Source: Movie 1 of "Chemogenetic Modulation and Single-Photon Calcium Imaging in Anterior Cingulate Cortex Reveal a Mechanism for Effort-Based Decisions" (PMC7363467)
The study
The authors train food-restricted male Long-Evans rats to press a lever for sucrose pellets on a progressive ratio schedule, with or without free lab chow as an alternative. They manipulate the anterior cingulate cortex (ACC) with DREADDs and, in separate rats, image its neurons with a head-mounted miniscope.

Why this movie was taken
It gives example imaging sessions in freely moving rats. Left half: no-choice session (PR, sucrose pressing only). Right half: choice session (PRC, chow also available in a ramekin). Top of each half: grey behaviour video beside one-photon imaging of ACC through a GRIN lens (GCaMP6f under the CaMKIIα promoter, brighter when calcium rises; false colour, showing spatial contours of activated cells). Middle: raster of lever presses (black) and head entries to the reward port (yellow). Bottom: calcium transients, presumably one row per cell. Played at 2x speed; no clock or scale bar visible in the frames supplied.

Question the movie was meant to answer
How does ACC calcium activity relate to lever presses and head entries in each session type?

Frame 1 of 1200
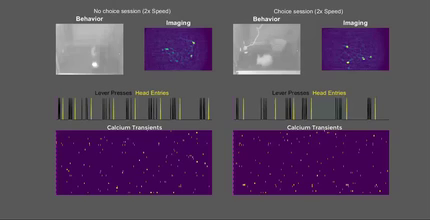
The anterior cingulate cortex (ACC) is thought to help a hungry rat weigh a reward against the work it costs. Here mainly pyramidal neurons, targeted through the CaMKIIα promoter, carry GCaMP6f. When such a cell fires, calcium enters through voltage-gated channels and the sensor brightens, then fades over a few hundred milliseconds, so each transient reports recent spiking, probably a burst. On a progressive ratio each sucrose pellet comes to cost more presses. Free chow adds a cheaper, less preferred option, and the movie asks whether ACC activity follows pressing and reward collection differently when that option exists.

At this moment a handful of scattered cells are active in each imaged field while most stay dim, as expected of a sparsely firing cortical population. The rasters already show the whole excerpt: the rat presses in bouts, each ending in a head entry to the port. Bouts are fewer and more widely spaced in the choice session, where a long interval without presses follows the fourth head entry; nothing labels its cause, and chow feeding is only one possibility. Transients are spread across rows and time in both sessions, with no obvious population-wide burst at bouts. Any link to pressing may therefore lie in subsets of cells, which one frame cannot establish.

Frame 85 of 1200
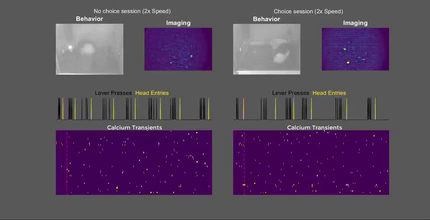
In both sessions the rat completes a work-then-collect cycle, and different ACC cells are active at its stages. Cells light up at matching positions in the two fields, so these are very probably the same cells of one rat imaged in two sessions. In the no-choice session, the rat finishes its first press bout on one side of the chamber, turns and crosses to the other. The time cursor reaches a head entry while it is there, so this is probably the port. It is now heading back, just before the next bout. In the choice session the same crossing comes later, and the rat is only now at its first head entry.

In the no-choice field, two cells bright at the start fade as pressing begins, a close pair at the field's edge brightens while the rat presses, and a lower cell peaks just after the head entry, then dims. In the choice field, a cell of the same edge pair is also bright during pressing and fades as the rat leaves. A central cell flashes during the turn and crossing, and an upper cell switches on at the head entry. The lower cell stays bright throughout, which suggests repeated firing, since a single transient would have decayed. This fits subset coding of task stages, but one cycle cannot exclude chance, movement-related firing or residual brain motion.

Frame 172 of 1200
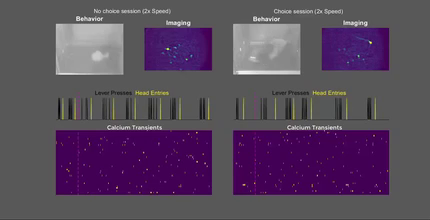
In the no-choice session, the rat repeats the whole cycle: it returns to the lever side, works through its second press bout, then crosses back and makes a head entry where the first occurred, which supports that side being the port. The edge pair is active again during the bout. A neighbouring ACC cell brightens as pressing starts, stays bright through the crossing and head entry, and dims a little as an upper cell rises while the rat lingers there, probably eating. The first cell's firing therefore outlasts the presses, and could reflect reward approach or ongoing task engagement. The upper cell lies where one lit at the choice head entry, which fits a shared response to collection.

In the choice session the rat stays near the port after its head entry, with the same two cells bright, then turns away and crosses the chamber without pressing. As it turns, those cells dim and a peripheral one lights up, at the position that was bright in the no-choice field when that session opened. The streak beside this cell comes and goes while its body stays bright, so the streak may be a vessel edge shifting with brain motion. Active subsets thus change near behavioural transitions in both sessions, but location or movement could explain this as well as effort or reward.

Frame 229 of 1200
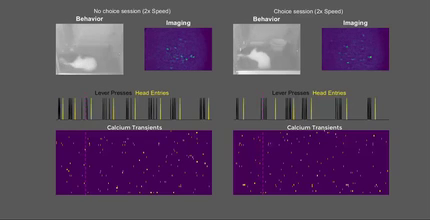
The rat is back at the lever and pressing in both sessions, and a cell of the edge pair is active in both fields. In the no-choice session the rat leaves the port, crosses and starts its third bout. The two cells that had been bright near the port stay lit through the crossing, then decline as pressing gets under way, while the edge cell rises moderately with the first presses.

In the choice session the rat reaches the lever side early but waits before its first presses. During that pause the peripheral cell that lit as it left the port fades, and two others brighten strongly: an upper cell and the edge cell. The upper one is much weaker once pressing begins, while the edge cell stays lit into the bout. The timing would suit a signal for preparing or deciding to work, though arrival or posture at the lever could equally explain it.

The edge cell has now been active in every bout of both sessions, so a small press-related subset is likely even though pressing does not recruit a large ensemble. Because its rise can come before the first press, it may signal being at the lever and ready rather than the presses themselves.

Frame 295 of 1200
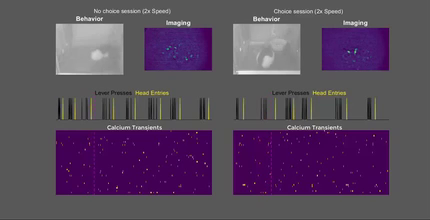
In the no-choice session, one ACC cell fires strongly during pressing, alongside moderate activity in the edge pair. It brightens sharply mid-bout, stays bright as the rat turns from the lever, and is weakening by the head entry, when a lower cell brightens and then dims while the rat lingers by the port. That lower cell is the one that fired from bout to port in the second cycle, and the mid-bout cell is a new partner, so the handover is not a fixed sequence of the same cells. The mid-bout cell is also the upper one that fired before pressing in the choice session, so it is not tied to one task stage.

In the choice session the edge cell decays during the bout, and only a brief signal from another peripheral cell follows near its end. Stronger activity returns after the rat stops pressing and turns away: a pair of cells lights up before the cursor reaches the head entry. One of them also flashed at this turn in the first cycle. Reward anticipation could drive it, but so could turning from the lever. One bout per session cannot show that choice weakens press-related firing.

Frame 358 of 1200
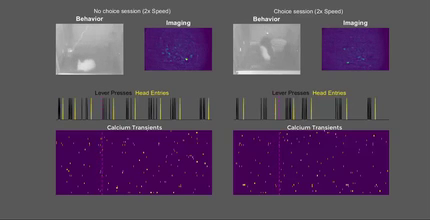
In the no-choice session, one ACC cell fires strongly as the rat switches from lingering at the port to returning to work. The rat holds almost the same posture there, probably eating, while an upper cell slowly fades. As it crosses, a lower cell brightens and becomes the strongest in the field just before the fourth bout. It sits where a signal lingered after the last head entry, so it is probably the same cell re-activated. That argues against a purely reward-consumption signal and fits re-engagement with the task or locomotion.

In the choice session, the pair that lit as the rat turned from the lever fades before the head entry, so it does not sustain a signal until reward collection. The lower cell that was bright around the first entry lights again just before this one and stays bright as the rat turns away, perhaps through repeated firing. The upper cell that switched on at the first entry also rises, but more weakly. Outcome could drive this repeat, but so could location at the port. The rat now turns toward the rear of the chamber, and the peripheral cell that lit during its previous departure stays dark, so leaving the port does not always recruit it.

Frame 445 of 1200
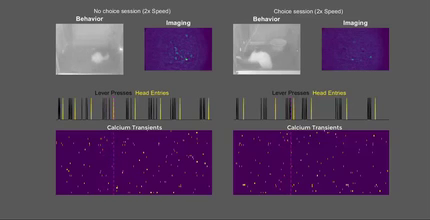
Pressing again coincides with ACC firing in both sessions, though only in a few cells. As the no-choice bout starts, the lower cell that lit during the return stays bright and the edge pair beside it joins. They decline while the rat keeps its lever-side posture, and a different nearby cell flashes late in the bout. Activity therefore changes within one action, so posture or location alone is a poor explanation; small paw and head movements remain possible.

As this rat turns from the lever and crosses, three lower-central cells brighten moderately together, just before the head entry. At the port a cell at the first one's position is bright again. If it is the same cell, it fires around both crossings, which fits locomotion or task transitions better than reward alone.

In the choice session, the cell lit at the head entry fades as the rat travels. A cell of the edge pair brightens just before the first press and remains visible, though weaker, well into the bout. It has now fired in all three choice bouts and all four no-choice bouts, so pressing, or readiness at the lever, recruits it whether or not chow is available.

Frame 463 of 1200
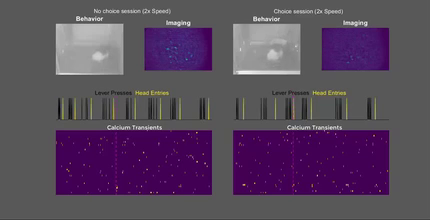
In the no-choice session, ACC activity passes between cells while the rat stays at the port in almost unchanged posture, probably eating. The lower cell that lit around the head entry stays bright at first, then weakens as a small group elsewhere in the field brightens, and a few transients in the lower raster rows line up with the cursor. A change without travel suggests that location or locomotion alone does not set which cells fire. Chewing, small head movements or the passage from collecting to consuming the pellet could all contribute.

In the choice session the rat ends its bout, turns and crosses, and the cursor reaches its head entry. The cells active during pressing fade as it turns, and the field stays dim through the crossing with only weak cells at the port. In the previous cycle a pair lit at this stage, so turning and reward approach do not reliably recruit strong firing in these cells. Cycle-to-cycle variability, or changing expected value, could explain the difference.

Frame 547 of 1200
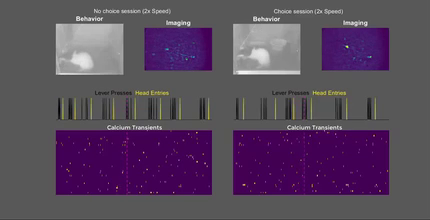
In the no-choice session, the strongest ACC firing of this cycle comes after reward collection, while the rat stays at the port and probably eats. Two neighbouring cells become very bright shortly after the head entry and hold for most of the stay. One falls as the rat starts to leave; the other, the upper cell that also rises at choice entries, outlasts the turn. This fits consumption or outcome evaluation better than approach, though chewing remains possible. As the rat swings toward the front of the chamber and crosses, the peripheral cell seen at choice departures lights briefly and the lower cell fires again. Moderate signals, including the edge pair, accompany the start of its fifth bout.

In the choice session the rat leaves the port sooner and goes straight back to work. The upper cell brightens just after the head entry, a second follows, and the peripheral cell joins as the rat turns toward the front; all weaken during the crossing. The edge cell rises before the first press, and another upper cell fires strongly early in the bout with the rat at the lever. Strong firing around pressing therefore occurs with chow available, although effort, posture and reward expectation remain entangled.

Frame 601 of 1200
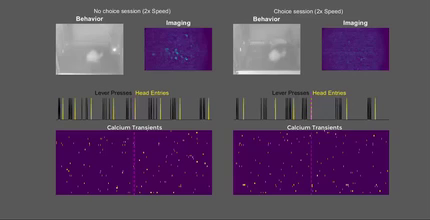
In both sessions the rat finishes a press bout and crosses to the port, but its ACC cells behave differently on arrival. In the no-choice session, the edge pair and a few scattered cells stay active through most of the bout, and others near them brighten briefly late in it. They have dimmed while the rat is still at the lever. As it reaches the port side, close to its head entry, the lower-central cells that brightened before the previous no-choice entry do so again, moderately and together. Reward approach, locomotion or arrival could drive them.

In the choice session, the upper cell that fired early in the bout stays bright through most of it and weakens before the rat turns, so its firing probably tapers off during pressing. Weak neighbours show as the rat turns, but the field is nearly dark at the head entry. This repeats the previous quiet arrival, so the approach itself does not reliably recruit strong firing here. A long press-free interval begins next, but one quiet moment cannot show that ACC activity predicts disengagement or chow.

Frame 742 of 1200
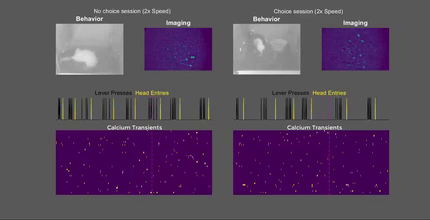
In the choice session, the rat stops working, yet its ACC stays active. The upper cell fires strongly just after the head entry, as it has at every choice entry, then a second cell follows and others light while the rat lingers at the port. Firing weakens before the rat leaves. It then stretches up in front of the bowl-like object, which its body briefly hides, while one or two other cells light. It soon moves away from the bowl along the rear wall, where scattered cells brighten moderately. The bowl is present only in the choice session, so it is probably the ramekin, but the head rises above it and feeding is not seen; sniffing, rearing or posture could drive these cells. Pausing work does not simply silence ACC.

In the no-choice session, without that option, the rat returns to work. The group active at arrival thins, and one cell fires strongly late in its stay at the port, fading as the rat turns to leave. Moderate signals accompany the approach to the sixth bout, and the edge pair strengthens soon after pressing starts, as in every earlier bout.

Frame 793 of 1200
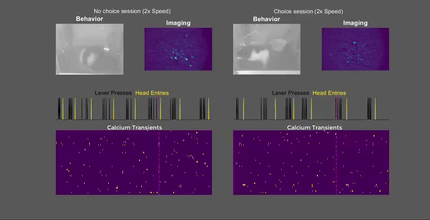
In the choice session, ACC activity peaks while the rat rears at the rear wall, away from the lever, and falls as it goes back to work. With the body stretched upright, one cell fires very strongly with several moderate companions. They fade as the rat comes down and turns, and the field is weak through the return. Only moderate signals are present as the next bout starts. The bowl-like object stands uncovered to one side through the peak, so eating is not its cause; rearing, head elevation, exploration or a decision to leave are more plausible.

In the no-choice session, the edge pair weakens mid-bout and a different lower cell fires strongly with an immediate neighbour, then decays. Another peripheral cell flashes near the end of the bout. The rat holds a nearly constant posture at the lever, so press-period firing again passes between cells. As it turns away shortly before its head entry, the lower-central group brightens together. This is the third successive approach with such recruitment, which fits anticipation, though turning and brain motion remain possible.

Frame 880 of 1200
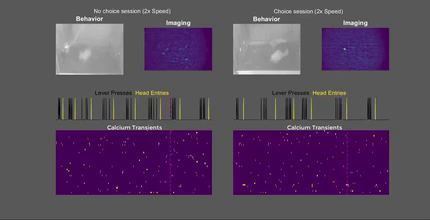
In the choice session, ACC firing begins with reward collection rather than accompanying the approach. As the rat settles into pressing, two widely separated cells fire, the lower cell and one of the edge pair, then weaken before it turns. The field is almost dark through the crossing; the upper cell switches on within a few frames of the head entry and is strong with the rat at the port. It has now risen at all five choice entries, which suits an outcome or collection signal, though arrival or chewing could drive it.

In the no-choice session, the lower-central group stays active through the head entry, and the same upper cell rises soon afterwards. The rat then makes a detour to the rear of the chamber and rears. A cell flares to the strongest signal of the interval at the position that fired during rearing in the choice session, and another across the field joins. The flare fades as the rat comes down and heads back to the lever. That peak falls outside both pressing and collection, and its repeat in two sessions fits rearing or head elevation better than task engagement.

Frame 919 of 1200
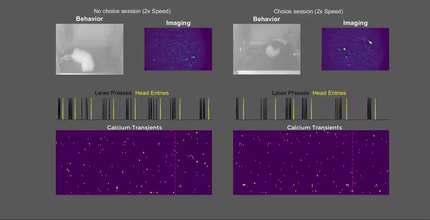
In the no-choice session, the edge pair fires once more as the rat works. The rat comes forward to the lever side, and these cells, dim beforehand, brighten sharply early in the seventh bout. They then decline while the rat keeps roughly the same place, so arrival at the lever alone does not explain the signal. The pair has been active in every bout, which makes it a recurring press-period signal. Streaks across the field at its onset suggest brain motion, but the cell bodies stay bright afterwards.

In the choice session, the upper cell stays bright while the rat lingers at the port, suggesting repeated firing beyond reward collection, and a second cell follows it, as after the two previous entries. As the rat turns from the port, the distant peripheral cell fires strongly. It has done so when the rat turned toward the front of the chamber, in both sessions, but not when it turned toward the rear. That pattern fits turning or head direction better than disengagement from the task.

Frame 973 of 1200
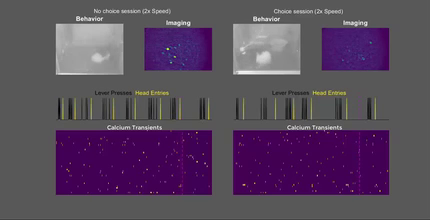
In the no-choice session, several ACC cells fire strongly together around reward collection, the clearest multicellular response so far. The edge pair has faded before the rat leaves the lever. As it crosses, a lower-central group brightens moderately. Three cells then rise sharply as the rat reaches the port, shortly before the logged head entry, and are near their peak around it, while the rat hardly moves. The two lower ones then weaken while the upper one stays brighter. The upper cell is the one that rises at choice entries, so collection engages it in both sessions. Moderate group activity has now accompanied four successive approaches, which fits anticipation. The sharper step at arrival suggests an added collection or outcome signal, although chewing and arrival remain possible.

In the choice session, the peripheral turn cell stays bright as the rat travels, then fades as it settles toward the lever side without pressing. Only weak, scattered cells remain. That timing fits the turn and travel better than the pause itself.

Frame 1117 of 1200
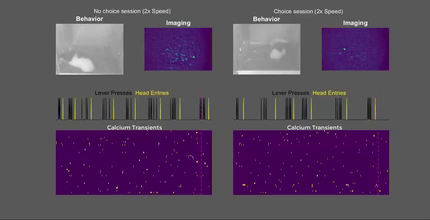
In the choice session, ACC cells fire just before work and again at collection. As the rat waits at the lever side, an upper cell and one of the edge pair brighten strongly. The upper cell fades around press onset, the edge cell persists into the bout, and the field is nearly dark by its end. The same two cells fired in the earlier pre-press pause, so a preparation signal is more plausible. The field is weak on arrival, then the collection cell strengthens just after the head entry with the rat still at the port, as at all five earlier choice entries; outcome, arrival or chewing could explain it.

In the no-choice session, the reward-time cells weaken and the rat rears fully upright while other cells brighten, among them the cell that flared in earlier rearing. Before it returns to the lever, with the head raised again, many lower-central cells fire, that cell very strongly, with no new reward. The group is therefore not purely reward-related, and head-raising or exploration is a likely driver. As pressing begins, the group drops to moderate activity and the edge pair becomes brightest.

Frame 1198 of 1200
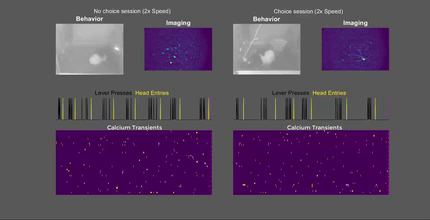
In the no-choice session, reward collection again recruits several ACC cells together. The edge pair strengthens early in the bout, its eighth bout in this session, and then fades with the rat still at the lever. Around the head entry a lower-central group brightens moderately. Two lower cells then rise sharply, and others, including the upper collection cell, join while the rat barely moves at the port. This fifth successive approach supports approach-related activity followed by a stronger collection or outcome signal, although chewing remains possible and the group has also fired without reward.

In the choice session, the collection cell fades and a second cell follows it, as after three earlier entries. The peripheral cell fires strongly as the rat turns from the port toward the front of the chamber, then declines during travel. This repeats the earlier front-going turns, so a turning or head-direction signal is more plausible than disengagement. A different lower cell then lights without any press; its radiating branches may be dendrites, or vessels shifted by brain motion.

Overall, small subsets recur at particular task stages, largely the same cells in both sessions, but these examples cannot separate effort or value from movement.

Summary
A hungry rat worked through press, cross, collect and return cycles while small subsets of ACC pyramidal neurons fired. Active cells sit at the same positions in both fields, so these are very probably the same cells of one rat in two sessions. GCaMP6f reports each cell's recent spiking with a slow decay, so timing is approximate. No clock is visible, so times are frame numbers. The no-choice session contains eight cycles, the choice session six, with a press-free interval from about 605 to 786.

Several cells recurred. An edge pair was active at the lever in every bout of both sessions, sometimes before the first press. An upper cell rose within about ten frames of all six choice head entries, and strongly around five of the eight no-choice ones. A peripheral cell fired when the rat turned from the port toward the front of the chamber, in both sessions. In the no-choice session a lower-central group recruited moderately before the last five entries (from about frame 433), with a sharp step at the last two (949–973, 1175–1198). In the choice press-free interval the rat stretched up in front of the probable chow bowl, then reared at the rear wall; feeding was not seen.

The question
The movie answers it partly. ACC activity relates to presses and head entries through small, recurring subsets, not a population-wide burst. The press-period pair and the collection cell follow the same events whether or not chow is available. The clearest difference is in number: several cells were active together around later no-choice entries (frames 973, 1198), whereas choice arrivals were mostly weak, followed by one strong cell (frames 880, 1117). Later work from the same group reports that its earlier imaging found phasic ACC activity during collection of the preferred reward (PMC11964290), which fits the collection cell. With one excerpt per session, the difference in number is suggestive only; display scaling, movement, chewing and effort are not separated, and no event-aligned averages are shown.

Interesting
1. One cell flared whenever the rat reared or raised its head, in the no-choice session (frames 841–877, 1031–1057, 1085–1129) and in the choice session (739–787). It probably reports rearing or head elevation rather than reward or chow. Confidence is moderate; it also gave weak signals during some bouts. Regressing activity on head-mounted accelerometer data would test this.

2. The edge pair peaked early and other cells flashed later within a bout while the rat kept roughly the same posture (frames 361–415, 715–787). They could track readiness and then bout progress. Confidence is low to moderate, because paw movements are unresolved and the late cells vary between bouts. Sorting cells by press number, and testing whether their timing scales with the ratio requirement, would help.

3. The peripheral cell fired on front-going turns from the port (choice 139, 487, 917, 1135; no-choice 515, and weakly at 185, 343 and 1099) but not on rear-going ones (choice 347; no-choice 81, 693, 841). That argues against a general disengagement signal and for turning or head direction. Confidence is moderate. Comparing matched turns with and without reward, with head direction tracked, would separate these.

